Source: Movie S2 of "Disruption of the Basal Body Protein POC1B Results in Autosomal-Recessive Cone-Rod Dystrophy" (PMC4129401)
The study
The authors look for gene variants in people with inherited cone or cone-rod disease, find variants in POC1B, which encodes a centriole and basal body protein, and test the gene's role in the eye by injecting zebrafish eggs with antisense morpholinos (MOs) against poc1b.

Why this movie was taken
It is a representative recording of the optokinetic response test (eye movements made while a striped pattern turns around the animal). One zebrafish larva, 4 days postfertilization, injected with 2 ng poc1b MO, is held upright in 3% methylcellulose in a small dish inside a drum with black and white vertical stripes (36° each). It is viewed from above through a stereomicroscope with fibreoptic light; there is no fluorescent marker. Air bubbles in the medium can reflect the drum. Protocol: 30 s counterclockwise rotation, 10 s rest, 30 s clockwise rotation, so the drum turns at 0–30 s and 40–70 s. The printed clock runs from 00:00:00 to 00:01:10. No scale bar is given. Movie S1 is the control-MO larva. The file is matched to Movie S2 by file order.

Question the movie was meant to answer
Do the larva's eyes move when the drum turns, and how do they behave during rotation compared with rest?

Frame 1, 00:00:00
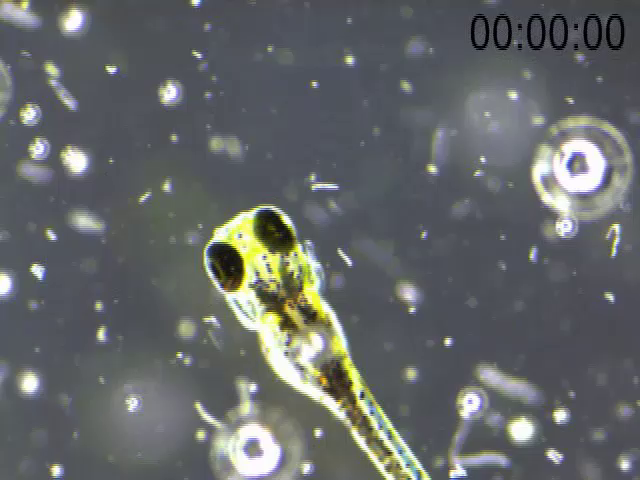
The larva's visual tracking circuit is about to be challenged with a turning pattern. In zebrafish at this age, cones do most of the seeing, because rods contribute little to behaviour until later. Cones signal through bipolar cells to retinal ganglion cells, whose axons carry motion information to the pretectum. From there, hindbrain and midbrain motor neurons drive the eye muscles, so that both eyes slowly follow the stripes and then flick back in a fast resetting saccade.

Each cone outer segment is a modified cilium built on a basal body, where Poc1b belongs. Knocking it down could therefore weaken the input to this reflex. A poor response alone would not place the fault in cones, since the brain circuit, eye muscles or general health could also fail, and spontaneous saccades can occur without any stimulus.

At clock zero, the larva lies dorsal side up with both eyes in view. Both eyes are formed and darkly pigmented, melanophores dot the head and the trunk looks straight, so there is no gross malformation at this resolution. Pigment hides the photoreceptors. The long axes of the two eyes run roughly along the body, which gives a starting position; one frame cannot show whether they are tracking.

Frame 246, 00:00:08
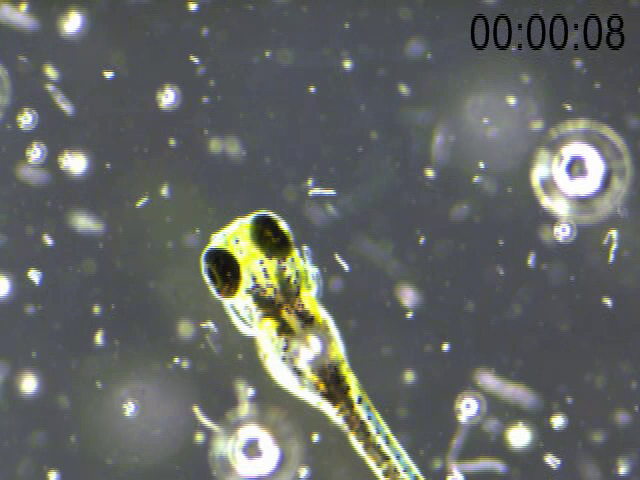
The larva's optokinetic reflex shows no clear output over the first eight seconds, although by the protocol the drum is already turning counterclockwise. Both eyes keep nearly the same angle to the head, with no progressive slow rotation and no distinct resetting flick. The larva shifts slightly together with the surrounding particles, so this is drift of the medium or dish rather than swimming or tracking.

A working reflex would normally carry both eyes in the stripe direction until a saccade recentred them. The steady gaze means that little motion drive is reaching the eye muscles, or that they are not responding to it. Weak cone signalling after Poc1b loss is one possible cause, but a fault in the retinal or brain circuit, in the muscles, or poor general health would look the same. No eye movement has yet shown that the motor side works, and very small or brief movements could be missed here.

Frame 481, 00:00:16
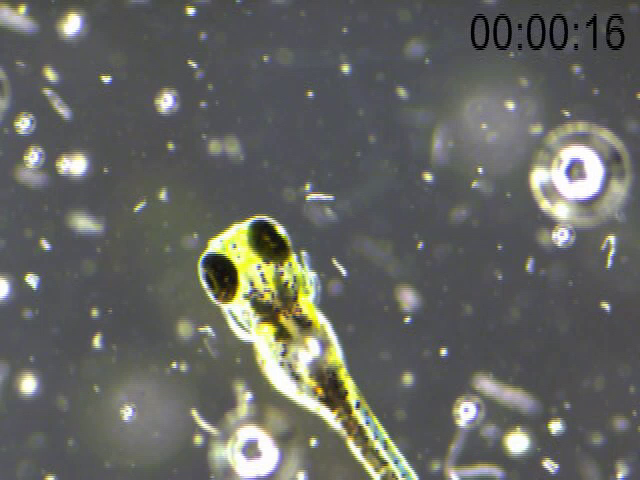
The larva's right eye begins to follow the stripes, though only just. After about eight seconds without a response it turns slowly nasalward, the counterclockwise direction of the drum, by about 1.5° between 8 and 16 s. The left eye stays within a few tenths of a degree. The head hardly rotates and drifts with the particles around it, so the turn belongs to the eye and is not swimming.

The asymmetry fits the circuit: the counterclockwise drum moves stripes from temporal to nasal across the right eye, the direction that drives the faster following in zebrafish larvae (PMC6910917). Some motion signal is therefore probably reaching the muscle that pulls this eye nasalward.

The output is very weak. The eye moves at about 0.2°/s, while the stripe reflections in the bubbles pass at a rate that makes the drum speed about 30°/s, so almost all of the image motion is left uncorrected and no reset is needed. Poor cone signalling after Poc1b loss is one explanation; a weak central circuit, weak muscles or poor health could also give so small a drive.

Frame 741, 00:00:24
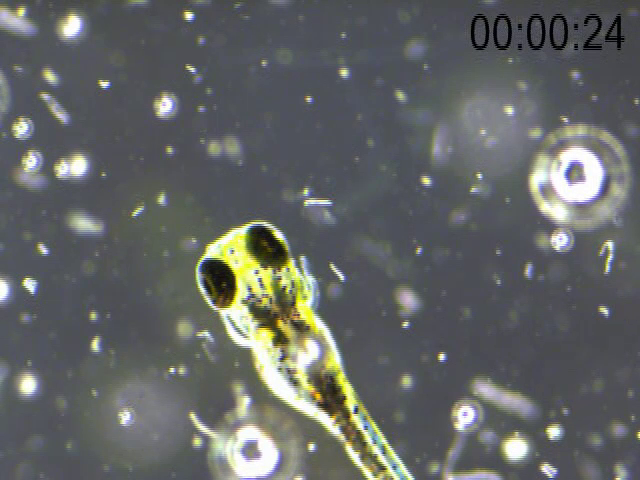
The larva's right eye goes on creeping nasalward in the direction of the drum, by about another 1° from 16 to 24 s, to roughly 3° from where it began. No fast reset interrupts it. The left eye changes by less than half a degree, and the head, trunk and neighbouring particles share the same slow drift.

A normal slow phase would cover this angle in a second or two and then be reset by a saccade. Here the eye has not moved far enough to call for one, so the missing flick says little about the saccade circuit. The steady pull does suggest that the right eye's horizontal muscles are receiving some directional drive, and probably that some motion vision survives.

The still trunk says little about the larva's health, because methylcellulose is used to restrain swimming while leaving the eyes free to turn within the head. Poor cone input after Poc1b knockdown remains a plausible cause of the weak drive, but a fault in the brain circuit, the ocular motor neurons or the muscles could limit it in the same way.

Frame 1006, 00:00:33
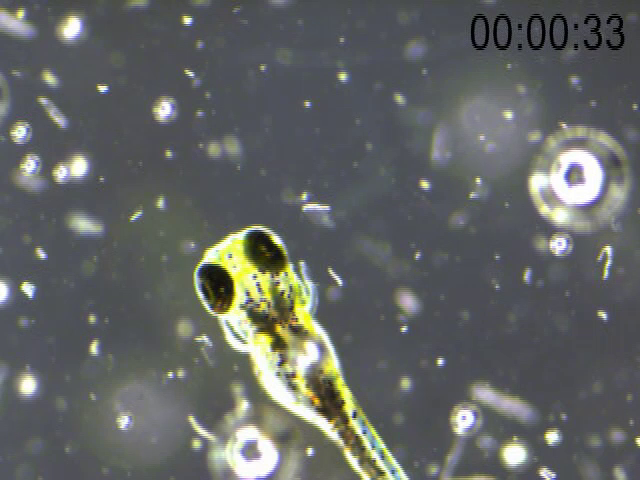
The larva's right eye stops turning when the drum stops, which ties its slow drift to the stimulus. It gains only about another 0.5° nasalward from 24 s to the end of the first rotation, then holds that angle, about 3.5° from its start, through the first seconds of rest. The left eye stays near its own starting angle, and the small shift of head and trunk is again shared with the surrounding particles.

The hold is informative. Passive drift of the larva continues through the stop, so it is a poor explanation for an eye turn that ends there. The eye also does not slide back toward its resting position, so the brainstem's position-holding circuit and the muscle are probably keeping it where the stimulus left it. No after-response is seen.

The first 30 s of stimulation therefore produced a weak, one-sided following movement and no resetting saccade. Whether the weakness begins in the cones or further along the pathway cannot be told from the eye's angle alone. The rest will serve as this animal's own baseline.

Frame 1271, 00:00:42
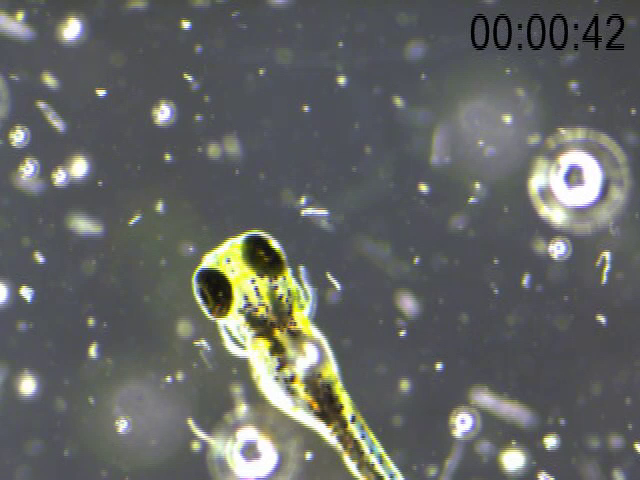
The larva's right eye keeps its nasalward angle through the rest, with less than half a degree of change from 33 to 42 s, while the left eye drifts by less than 1° and neither eye makes a clear spontaneous saccade. The slight displacement of the larva is again shared with nearby particles. This is the animal's baseline: without stripe motion the right eye stands still, in contrast to its slow creep during the first rotation.

The reflections in the bubbles start to move again at about 41 s, close to the protocol's 40 s. Reversal is a useful new test: motion from temporal to nasal drives the stronger following in zebrafish larvae (PMC6910917), so the left eye now receives the preferred direction, and the opposing horizontal eye muscles must pull. A one-sided defect could therefore be unmasked here. About one second of clockwise motion is too short to judge, and the first rotation already showed that this larva may need several seconds to respond.

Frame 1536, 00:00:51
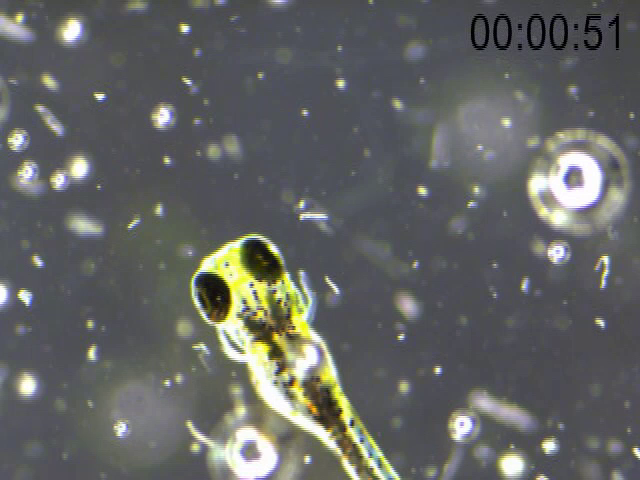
The larva's right eye reverses with the drum. It holds for about three seconds after the stripes start moving clockwise, then from about 45 s turns back temporalward, by about 1.7° by 51 s. The left eye turns the same way by less than 1°, close to the limit of what can be seen. Head, trunk and nearby particles keep drifting together with no matching reversal, so a passive tilt of the larva is a poor explanation.

A change of direction that follows the stimulus is what an optokinetic slow phase should do, so this is probably residual tracking. It implies that motion direction is still being read by the retina and pretectum, and that both nasalward and temporalward muscles of the right eye can act.

The response is still tiny, roughly 0.3°/s against a drum moving at about 30°/s. The left eye now has the preferred temporal-to-nasal motion yet moves less than the right, so the defect is uneven between the eyes. An unequal loss of cone output is possible, but so is weaker motor output to the left eye.

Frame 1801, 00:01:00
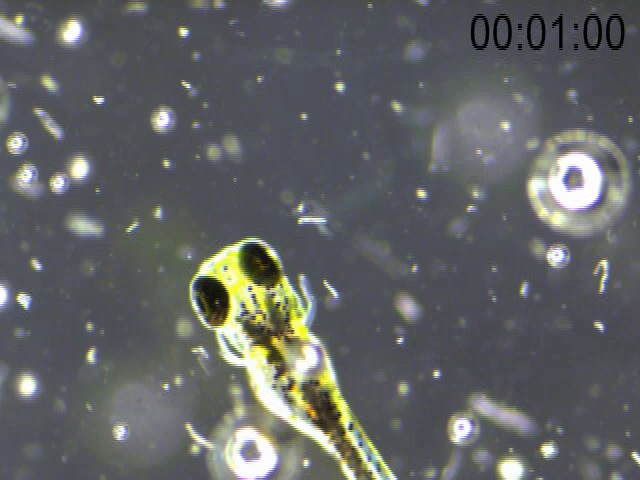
The larva's right eye keeps following the clockwise stripes, turning about another 1.7° temporalward until about 58 to 60 s, when it is back close to the angle it had at the start of the recording. The left eye shifts the same way by less than half a degree. There is no reset, and the whole larva drifts slightly with the particles around it.

The right eye has now made a slow turn in each stripe direction, of about 3.5° both ways, with a hold during the rest. That pattern argues for a reflex that is severely weakened but not absent.

The stimulus narrows the reading a little. Stripes of 36° are very coarse for a zebrafish eye, so a modest loss of visual acuity should not reduce tracking this far. If the fault is visual, it is probably a severe loss of cone signal or of its transmission through the retina.

Developmental delay is another possibility. In normal larvae this reflex is present at about 3 days (PMC2941499), and morpholino injection can slow development. Formed, pigmented eyes argue against a gross delay, but not against immature photoreceptors, circuits or eye muscles.

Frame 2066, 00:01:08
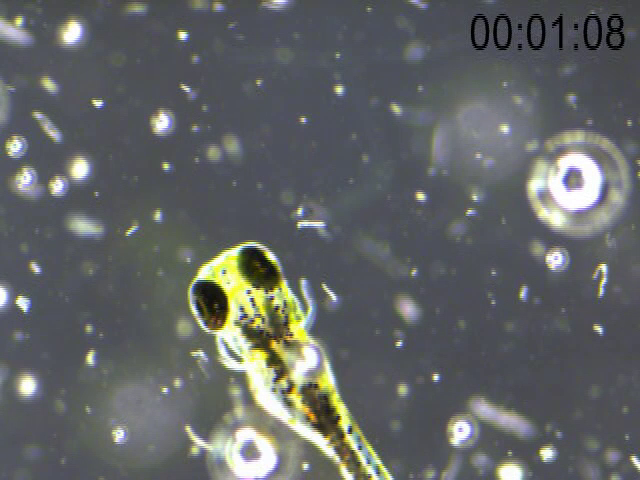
The larva's motor system makes its one clear fast movement here. After about six seconds with the right eye still, although the stripes keep turning clockwise, the head and trunk twitch twice at about 66 s, within one second. The surrounding particles do not jerk with them, so the larva's own muscles are acting. During the twitches the right eye flicks nasalward by about 2°, against the drum, and stays there; the left eye jumps about 1° the same way and then partly slides back.

The direction is right for a resetting saccade, which flicks the eyes back against the stripes, and the fast, held step shows that the right eye's muscles can move it quickly. Its timing with a body twitch leaves another reading: the eye step may belong to a spontaneous movement of the whole animal, and part of it may come from the head shifting.

Either way, complete paralysis of the eye muscles is now unlikely, so weak visual drive gains weight. A mild motor or general health defect remains possible. Tilting the larva in the dark to evoke vestibular eye movements would test the motor side, and retinal recordings and outer segment histology would test the cones. Rescue with poc1b mRNA would address specificity.

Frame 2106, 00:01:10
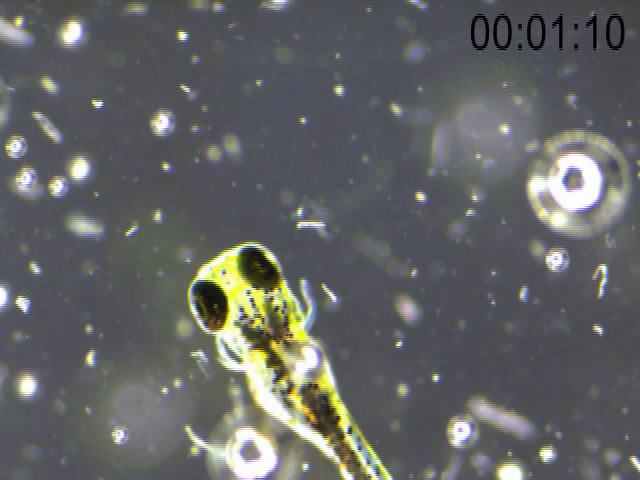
The larva's right eye ends the recording at the nasalward angle reached by its flick, about 3° from its starting position. Over the last two seconds neither eye shows clear following or another saccade, and the head and trunk are quiet again apart from drift. Shifting reflections in the air bubbles show that the striped drum was still turning, so a missing stimulus is an unlikely reason for the pause.

For this larva, the movie's answer is a severely reduced optokinetic response. The right eye crept about 3.5° with each stripe direction and held still at rest, while the left eye barely moved, and only one flick that could be a reset appeared in a minute of rotation. That fits a loss of cone signalling if Poc1b is needed to build or maintain the cone's ciliary outer segment, with enough signal left for a trace of tracking. The movie shows only the behaviour: it cannot separate poor vision from a weakened brain circuit or eye muscles, although the flick shows that the muscles are not paralysed.

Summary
The zebrafish larva's optokinetic reflex normally turns motion across the retina into eye movement. Cones, the main input at this age, signal through bipolar and ganglion cells to the pretectum, and brainstem motor neurons then pull both eyes slowly after the stripes, with fast resetting saccades. Poc1b belongs to the basal body that carries the cone's ciliary outer segment, so its loss could starve this pathway of input.

In this poc1b morphant, the reflex is reduced to a trace. During counterclockwise rotation the right eye, after about 8 s, crept roughly 3.5° in the drum's direction. It held through the rest, then from about 45 s turned back by a similar angle with the clockwise stripes until about 58 s. The left eye stayed within about 1.5° of its starting angle. At about 66 s the body twitched and the right eye flicked about 2° against the drum. Otherwise the larva drifted with nearby particles, carried by its medium. The weak drive probably reflects poor cone output, but a central, muscular or general health defect could also contribute.

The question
Barely: the right eye moves slowly with the drum in each direction and holds still during rest, while the left eye hardly moves. The right eye's speed is about 0.1–0.3°/s, against a drum speed of about 30°/s estimated from the stripe reflections in the bubbles. Those reflections stop at about 30.5 s and resume at about 41 s, so the stimulus was delivered. The control larva in Movie S1 follows with both eyes at about 1–5°/s, with eight resets during the first rotation and six during the second, and keeps its eyes nearly still at rest.

The movie therefore shows a severe loss of tracking, with a probable residue that is too slow to notice by eye. It does not show why tracking failed, and one larva with one control cannot establish that poc1b loss is responsible.

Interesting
1. The residual tracking is uneven: the right eye moves in both directions, and the left eye moves less even when clockwise stripes give it the preferred temporal-to-nasal motion. Vision or motor output may be worse on the left. Confidence is moderate for the movement and low for the cause. Covering one eye at a time, and slowing the drum, would test it.

2. The flick at about 66 s comes with two body twitches within one second. It could be a resetting saccade or part of a spontaneous whole-body movement; it does show that muscles of the eye and trunk can act. Vestibular eye movements evoked by tilting in the dark would test the motor side, and longer recordings would show whether flicks need the stripes.

3. The right pectoral fin stands gradually farther from the body by the end, and the view of the swim bladder shifts over the same minute. A slow roll of the larva in the medium explains both better than fin beating, though weak muscle tone is possible. Confidence is low. Comparison with an anaesthetised larva in the same medium would separate these.

